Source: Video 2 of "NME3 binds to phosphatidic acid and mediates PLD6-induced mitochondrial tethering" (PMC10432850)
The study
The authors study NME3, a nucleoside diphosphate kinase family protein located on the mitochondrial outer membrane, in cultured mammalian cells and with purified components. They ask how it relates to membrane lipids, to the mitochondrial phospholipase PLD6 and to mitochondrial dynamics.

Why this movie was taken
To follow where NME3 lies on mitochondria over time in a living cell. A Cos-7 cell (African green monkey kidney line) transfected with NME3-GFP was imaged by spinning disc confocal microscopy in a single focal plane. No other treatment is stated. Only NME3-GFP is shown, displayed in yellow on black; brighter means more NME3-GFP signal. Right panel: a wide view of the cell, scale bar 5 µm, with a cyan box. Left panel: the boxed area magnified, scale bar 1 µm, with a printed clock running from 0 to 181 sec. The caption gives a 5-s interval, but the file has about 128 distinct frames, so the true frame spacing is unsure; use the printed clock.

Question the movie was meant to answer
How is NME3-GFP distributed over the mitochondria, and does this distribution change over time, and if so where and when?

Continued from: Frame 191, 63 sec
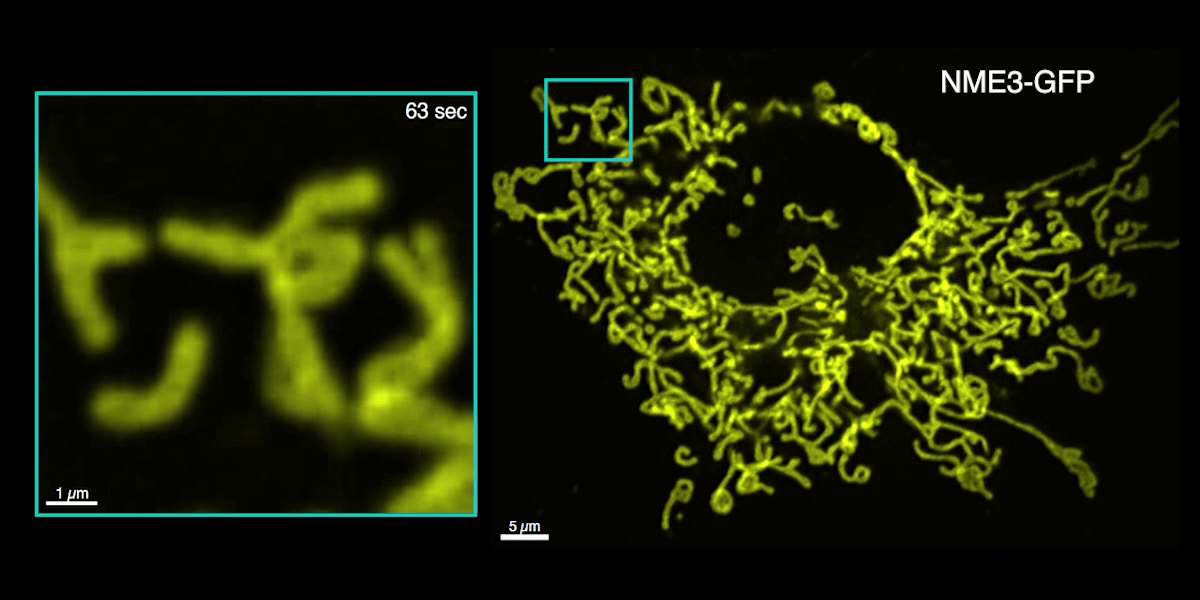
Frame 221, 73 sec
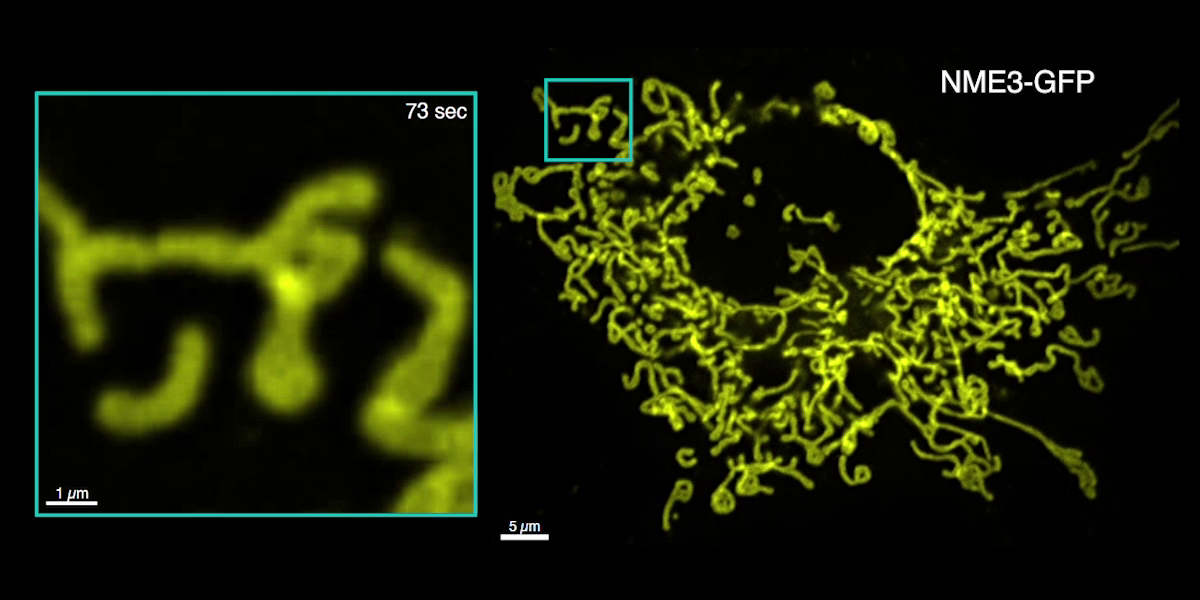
NME3 clusters at the first contact for a third time, just as the first partner mitochondrion completes its withdrawal from the bent one. By 68 sec its wedge-shaped body has rounded into a bulb on a short neck, and an NME3-bright spot about half a micron wide marks where that neck meets the loop. The spot persists at 73 sec, while bulb and loop keep an even coat. Rounding fits release of a pulling force. The slackened membrane may press more closely against the loop, allowing NME3 to be held there, or may simply overlap it more.

At the long-lasting contact, NME3 fades over the same 10 sec, so its sharpening at 63 sec was brief. The two sites evidently vary independently of overall brightness.

The loop's side arm closes its gap with the other neighbour between 68 and 73 sec, forming a nearly continuous tubule. NME3 shows no build-up at this end-to-end junction, again separating first touch from enrichment; fusion remains unproven.

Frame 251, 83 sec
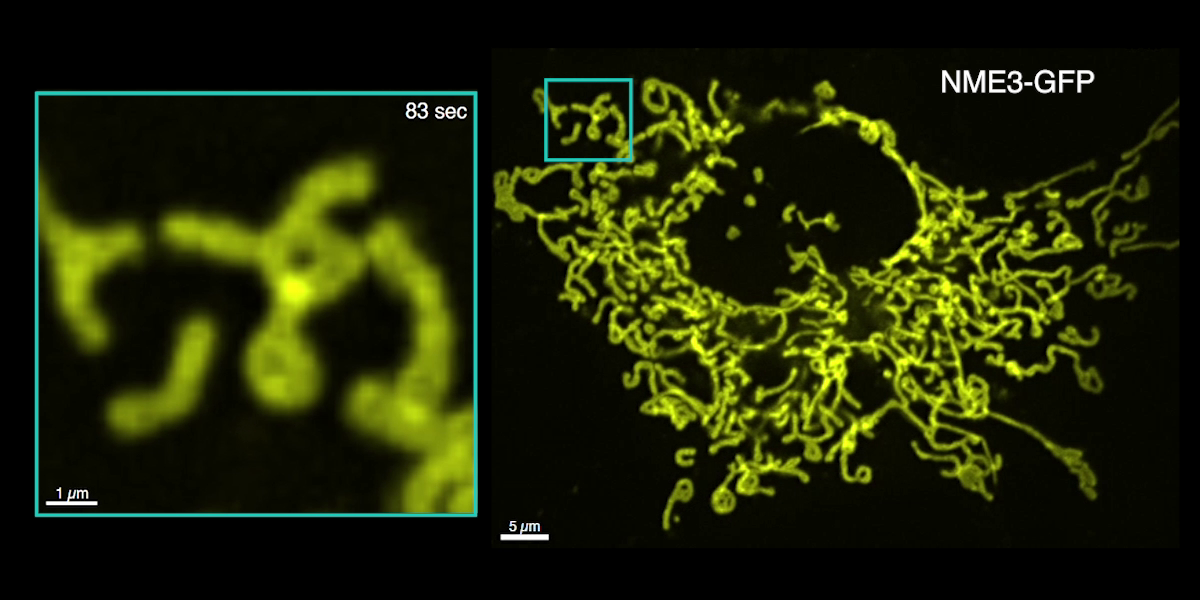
NME3 stays clustered at the first contact while end-to-end contacts around the loop form and break without it. The spot at the bulb's neck shrinks to about half its area at 78 sec, then regains it at 83 sec, brightening more than the mitochondria and background around it. Below it the neck narrows but stays continuous, so NME3 is probably held at closely paired membranes, in an amount that can change within 5 sec. It could also mark a future division site, or the bulb's tip lying over the loop to a varying extent.

The loop's side arm separates from its other neighbour by 83 sec, so that junction lasted no more than about 15 sec. The break falls near the faint notch visible at 73 sec, which fits two ends that touched and parted, though brief fusion followed by division is possible.

Opposite, the bent mitochondrion returns to the loop: a faint, thin process spans the gap at 78 sec, and its blunt end reaches the loop's pointed corner by 83 sec. NME3 does not gather there, again separating first touch from enrichment.

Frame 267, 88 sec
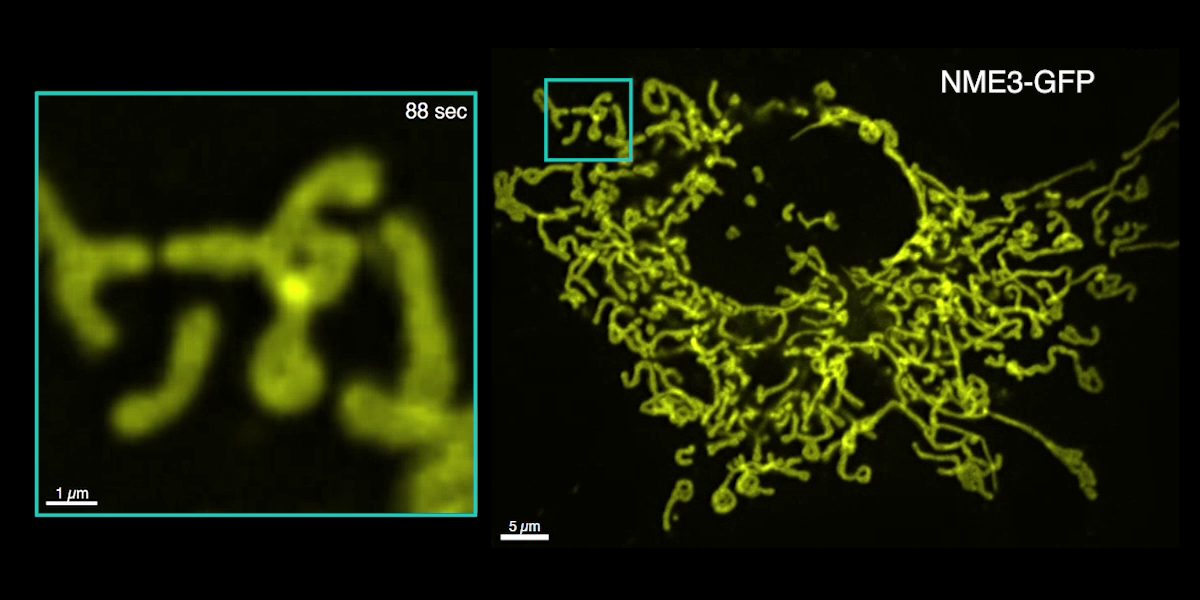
NME3 remains clustered at the first contact, now for at least 20 sec. Its compact spot stays intense at 88 sec while the surrounding tubules dim slightly, so the general brightening I cautioned about at 83 sec cannot account for this enrichment. The spot sits where the bulb's neck meets the loop, and the neck remains continuous, so there is still no division. NME3 is probably retained at closely paired or sharply curved membrane there, although the neck lying over the loop could still add signal.

The bent mitochondrion meanwhile draws back from the loop, whose pointed corner flattens as if a pull had been released. Only a faint haze remains in the gap, perhaps a thin membrane thread or out-of-focus tip, without an NME3 build-up. On the opposite side, the loop's side arm swings into line with its other neighbour, narrowing the gap between their ends. NME3 stays even on both tips, so approach alone again brings no visible recruitment.

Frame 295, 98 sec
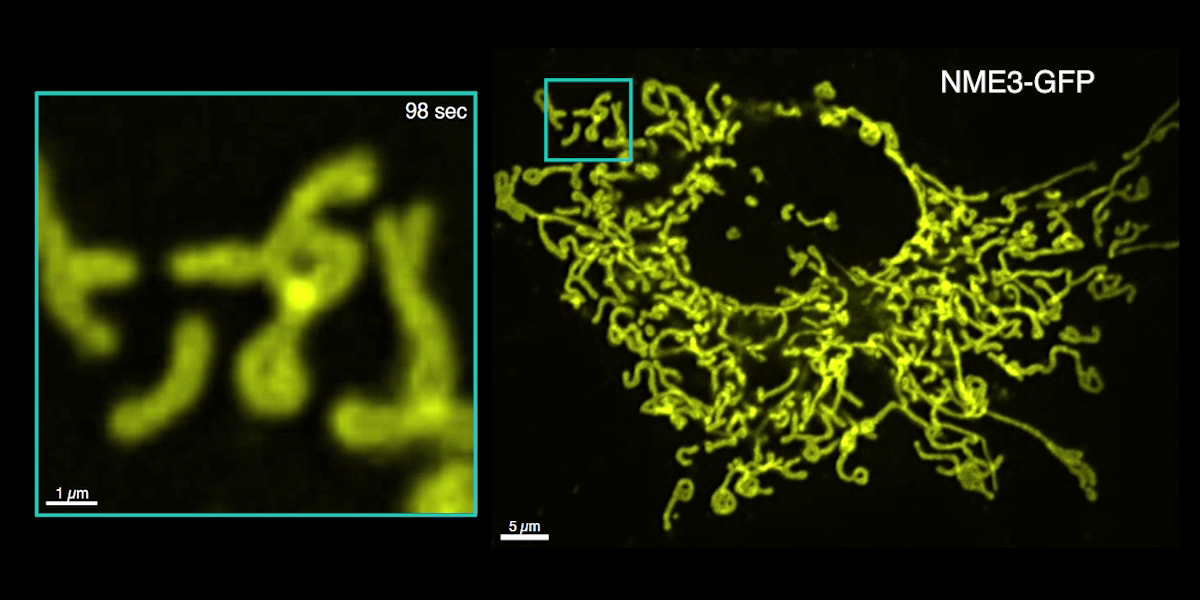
NME3 stays clustered at the first contact, now for at least 30 sec, while the bent mitochondrion touches the loop and leaves again. At 93 sec its bent tip meets the loop's corner; by 98 sec a clear gap has returned, so this contact lasted less than about 10 sec. NME3 stays even there at both times, whereas the spot at the bulb's neck remains intense although the neck thins and tilts. Stable retention at one junction beside a brief, unenriched touch suggests that NME3 marks a longer-lived membrane state, perhaps tight tethering or a constriction, though fixed overlap could also persist.

After release, the bent mitochondrion's free end shows two distinct prongs, strengthening the case for a real branch; neither concentrates NME3. At its long-lasting contact, NME3 brightens modestly by 93 sec and remains so, but the general brightening at 98 sec limits that comparison. The loop's side arm and its other neighbour move farther apart, so their alignment at 88 sec did not lead to rejoining.

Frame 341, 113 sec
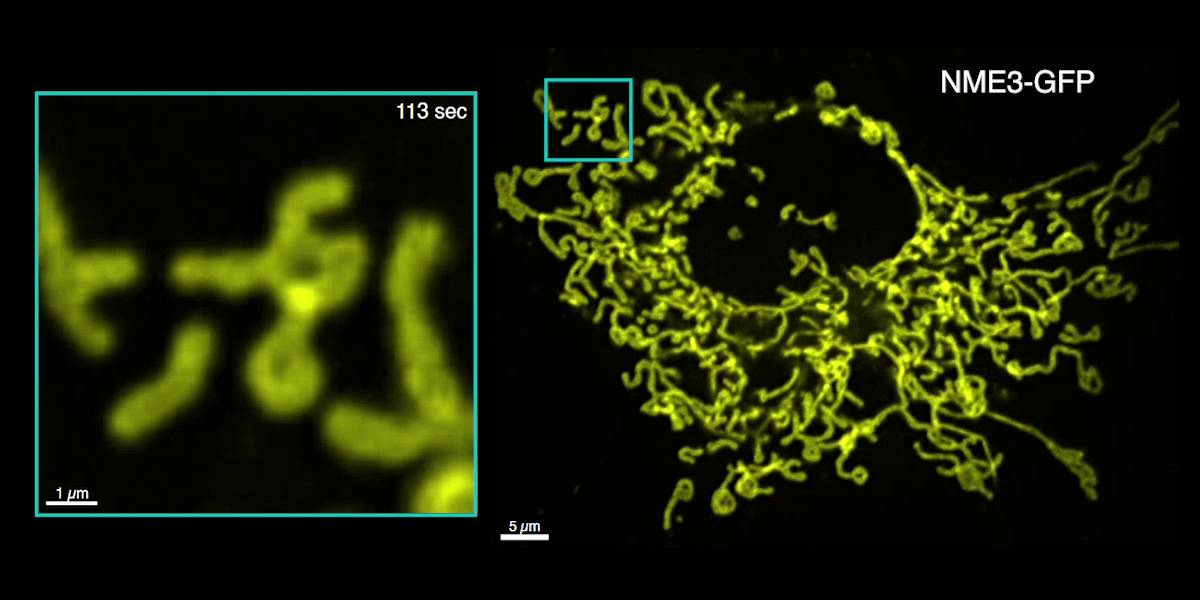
NME3 stays clustered at the first contact, now for at least 45 sec, while it disperses from the long-lasting contact nearby. At the first contact the spot changes little, covering about 0.3 µm² from 103 to 113 sec. The neck below thickens rather than pinching, which weakens the idea that this NME3 marks an approaching division. Retention between tethered membranes remains plausible, although the process lying over the loop could also persist this long.

At the long-lasting contact, NME3 first brightens slightly, to about 1.7 times the typical tubule signal at 108 sec, then drops within one 5-sec step to nearly the same coat as its tubules, as the corner opens and the tubules straighten. NME3 may be released as paired membranes separate or merge, or less membrane may simply be stacked. A rounded mitochondrion below the lower neighbour meanwhile becomes almost as bright as the first contact, across a dark gap from the mitochondria followed here. Brightness of this order can therefore appear on a rounded body with no visible contact with them, perhaps from its own folded or stacked membrane.

The bent mitochondrion's two prongs draw together as its free end curves away from the loop. The first partner's bulb again shows a dark centre, so it is probably a curled tubule that had tightened, not a swollen body.

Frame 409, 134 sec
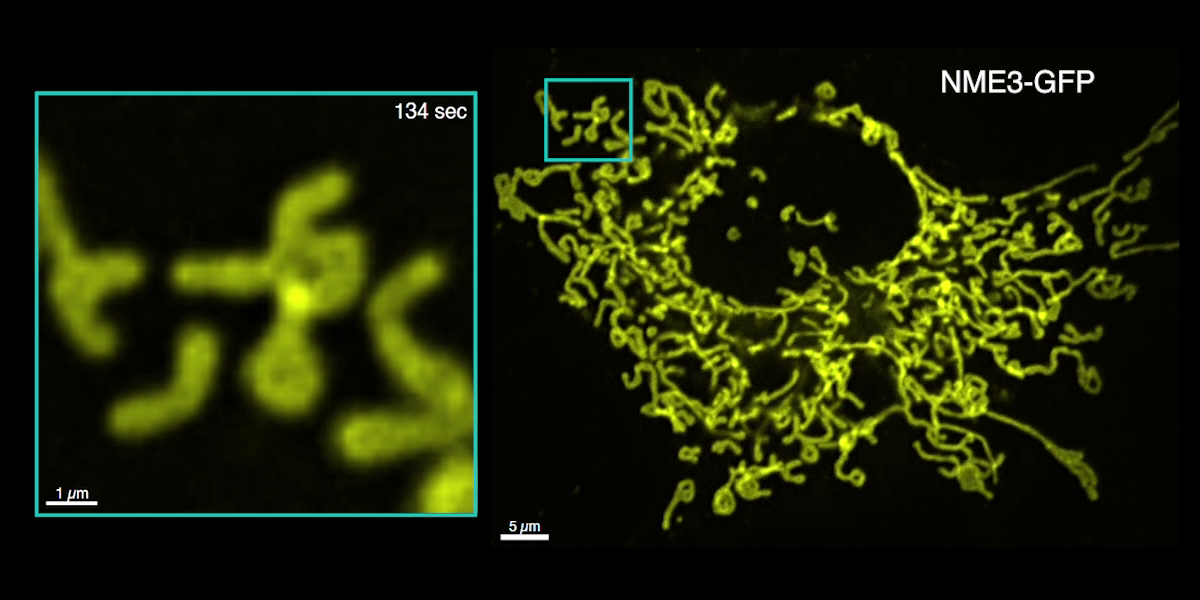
NME3 remains clustered at the first contact, now for at least 65 sec, through every recorded time point while both mitochondria change shape around it. The spot shrinks to about 0.2 µm² at 123 sec and regains about 0.3 µm² by 134 sec. The loop's opening and the dark centre of the first partner's curled bulb both shrink, yet the neck stays continuous, so no division has followed. NME3 may exchange freely while tethers or lipids at the junction keep retaining it; overlap that shifts with the moving membranes cannot be excluded.

The bent mitochondrion folds into an elbow, with its free end swinging outward between 123 and 134 sec. A faint side branch shows briefly at 123 sec. NME3 stays even around the elbow, so bending a tubule does not by itself concentrate it, although finer curvature, as in a neck, remains untested. At the long-lasting contact, NME3 brightens at 119 sec and then fades, so this site again gains and loses NME3, or membrane overlap, within seconds.

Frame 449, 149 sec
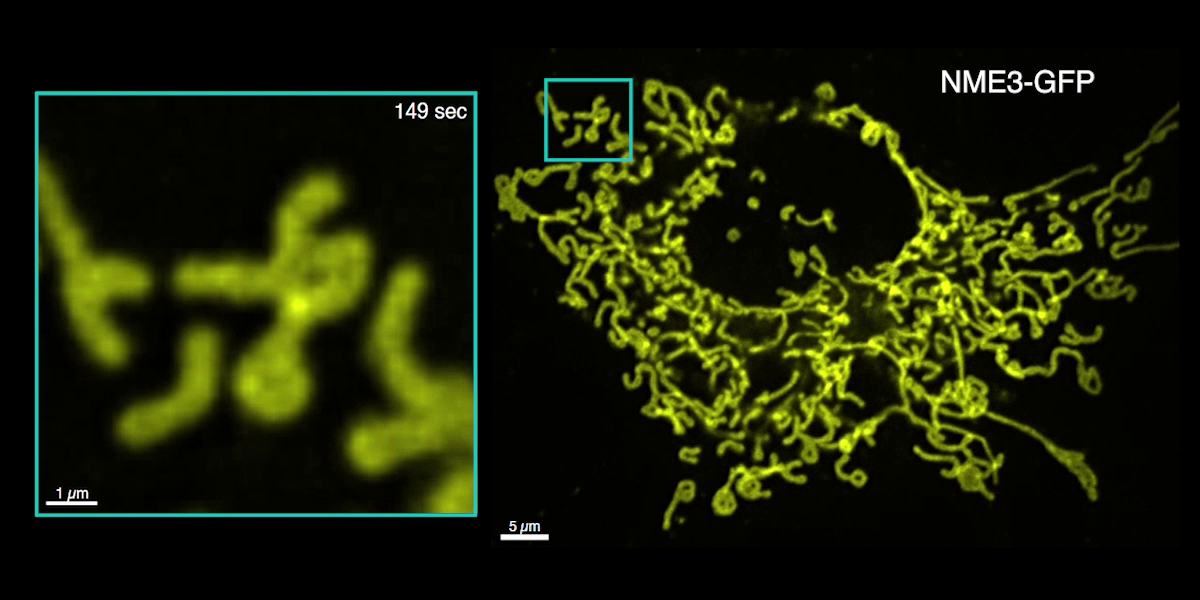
NME3 stays clustered at the first contact, now for at least 80 sec, but the amount gathered there rises and falls as the first partner mitochondrion changes shape. At 139 sec its bulb is drawn into a teardrop and the spot shrinks. By 144 sec the bulb has rounded up and the spot is larger and brighter, and at 149 sec it is smaller and dimmer again, though still distinct. The rise at 144 sec echoes that at 68 sec, when the bulb also rounded: slack membrane may press against the loop and hold more NME3. More overlap would do the same, and the dimming at 149 sec, with the bulb still round, shows that shape alone does not set the level. The neck stays continuous, so there is still no division.

The bent mitochondrion's elbow opens into a gentler curve as its free end swings upright, with NME3 even along it. Its long-lasting contact shows no compact spot, although the two mitochondria remain joined, so contact again does not guarantee enrichment.

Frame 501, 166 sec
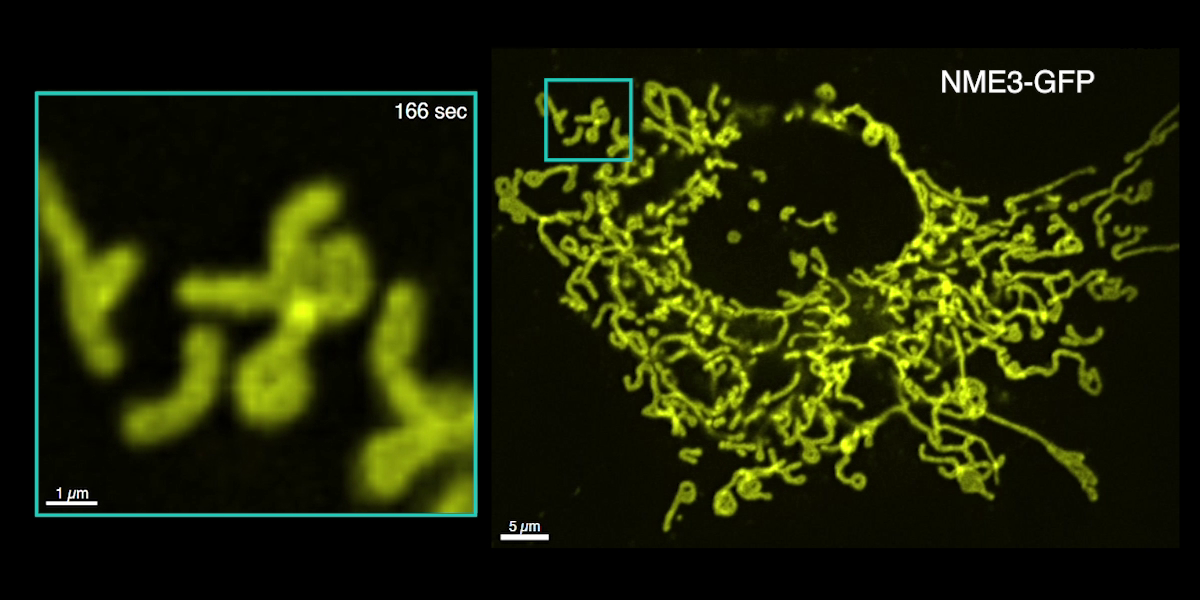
NME3 stays clustered at the first contact, now for at least 95 sec, and its level there rises again. The spot becomes larger and brighter by 154 sec, then more compact but still strong through 166 sec, while the nearby tubules keep an even coat. The first partner's bulb is stretched toward the loop at 154 and 161 sec and rounds up only by 166 sec, so my earlier link between NME3 build-up and a rounded, slack bulb looks wrong. NME3 is probably controlled locally, by tethers or lipids at the junction, though changing overlap could still contribute. The neck remains continuous.

At the long-lasting contact, the lower neighbour partly pulls away by 161 sec, leaving a dim gap, and is broadly joined again by 166 sec. NME3 forms no compact spot there, so renewed contact again does not ensure enrichment. The other neighbour's branch swings away from the loop's side arm between 161 and 166 sec, again with even NME3 on both ends.

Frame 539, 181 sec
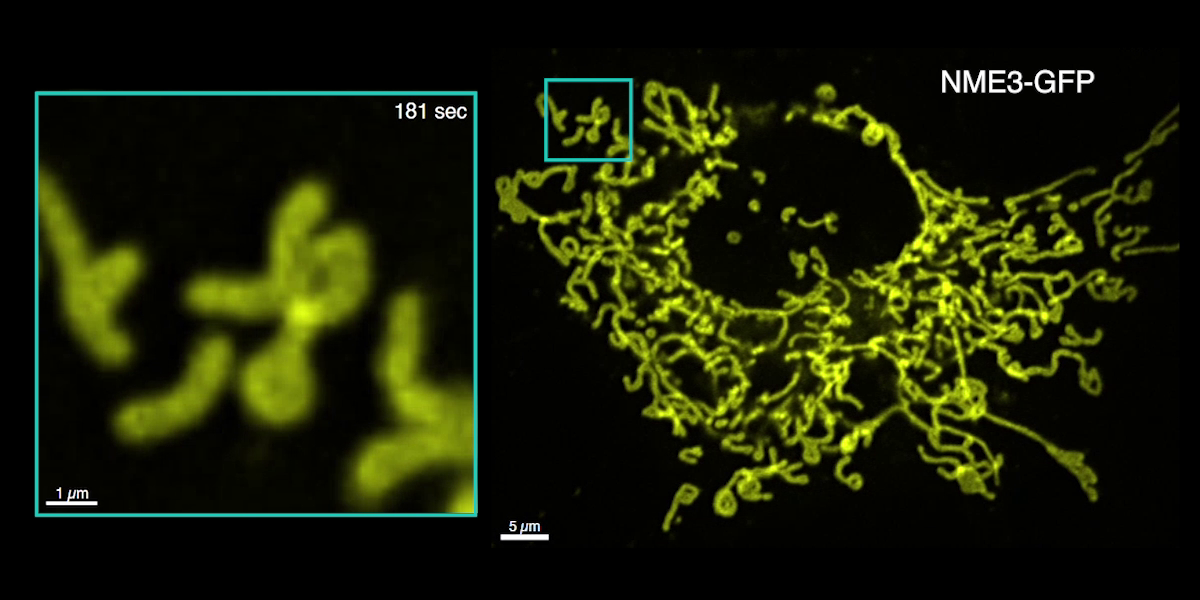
NME3 remains clustered at the first contact to the end of the movie, now for at least 110 sec, while the mitochondria around it keep moving. The spot keeps nearly the same size, a little over half a micron long, from 171 to 181 sec, and its level eases only slightly as the loop's opening widens. The first partner's bulb rounds by 171 sec, stretches at 176 sec and rounds again. Its neck stays continuous, so neither separation nor division follows this long enrichment.

A separate curved mitochondrion straightens and brings its tip close beside the bulb without concentrating NME3, and the long-lasting contact stays broadly joined with a nearly even coat. Neither nearness nor contact is therefore sufficient.

Overall, NME3 coats the whole outer membrane but also gathers locally, briefly at some contacts and persistently at one. Tethering or a local lipid such as phosphatidic acid could hold it there. Yet at these last time points the spot is about as bright as the neck and the loop added together, which is what two stacked membranes would give. Without membrane, lipid and content-mixing markers, neither overlap nor fusion can be settled.

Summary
NME3 coats the outer membranes of nearly all mitochondria in this cell and also brightens for a time at some of the sites where they meet. At 0 sec it is already bright at a long-lasting contact between the bent mitochondrion and its lower neighbour. By 10 sec a second mitochondrion reaches the loop, and NME3 forms a strip about 1.1 µm long at this first contact, which disperses by 25 sec. NME3 clusters there again at 40–58 sec, weakens at 63 sec, then persists from 68 sec to the end at 181 sec, its bright area varying between about 0.16 and 0.38 µm² while the mitochondria keep moving. At the long-lasting contact, NME3 sharpens at 35 and 63 sec, drops between 108 and 113 sec, returns briefly at 119 sec and is nearly even at the end. Brief touches, such as those near 20, 83 and 93 sec, show no build-up. NME3 may diffuse along the membrane and be held where surfaces stay closely paired, perhaps by tethers or phosphatidic acid, but stacked membrane could give the same pattern. Motors probably drive the reaching and retraction, as KIF5B does for thin mitochondrial tubules in other Cos-7 cells (PMC7478960).

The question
Partly answered. The movie shows that NME3-GFP covers mitochondria almost continuously and that its local brightness changes within about 5 sec, with little overall loss of signal. It brightens at contacts: the long-lasting contact at 0, 35 and 63 sec, the first contact at 10, 40–58 and 68–181 sec, and a further junction of the lower neighbour at 25 sec. Free ends and brief contacts keep an even coat, so touching is not sufficient. The movie does not settle whether these spots are true enrichment. At the first contact they reach about twice the typical tubule signal, close to the neck and loop added together, and several time points are near the display's ceiling, so any excess there is hidden. There is no second outer-membrane marker and only one focal plane. Fusion is also unproven. Only a few sites were followed closely, in one cell.

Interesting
1. The NME3 cluster at the first contact outlasts repeated reshaping, without visible separation or division. It may mark tethering that stalls before fusion, or a neck that stays lying over the loop. Moderate confidence in persistence, low in cause. In other work NME3 binds phosphatidic acid at mitochondrial tips and tethers mitochondria without its catalytic histidine (PMC10938004). Test with a second outer-membrane marker in unsaturated images, photoactivated matrix GFP for content mixing, and PLD6 or mitofusin loss.

2. NME3 at one contact rises and falls within seconds, independently of the other. This suggests local, reversible holding rather than a fixed scaffold. Low to moderate confidence, since changing overlap would do the same. Test with photobleaching of a spot and neighbouring tubule, alongside a phosphatidic acid sensor.

3. Many mitochondria are curled into loops or bulbs, and thin processes repeatedly reach out and retract. Curling could be normal in Cos-7 cells, or reflect NME3-GFP overexpression or light stress. A companion movie of this study makes excess NME3 worth testing: tubules round up and cluster within about 30 min of recruiting NME3 to the outer membrane, but stay tubular with the recruiting tag alone (one cell each). Confident in the shapes, not the cause. Test by comparing untransfected cells and low expression at low light, and by labelling microtubules while disrupting them.

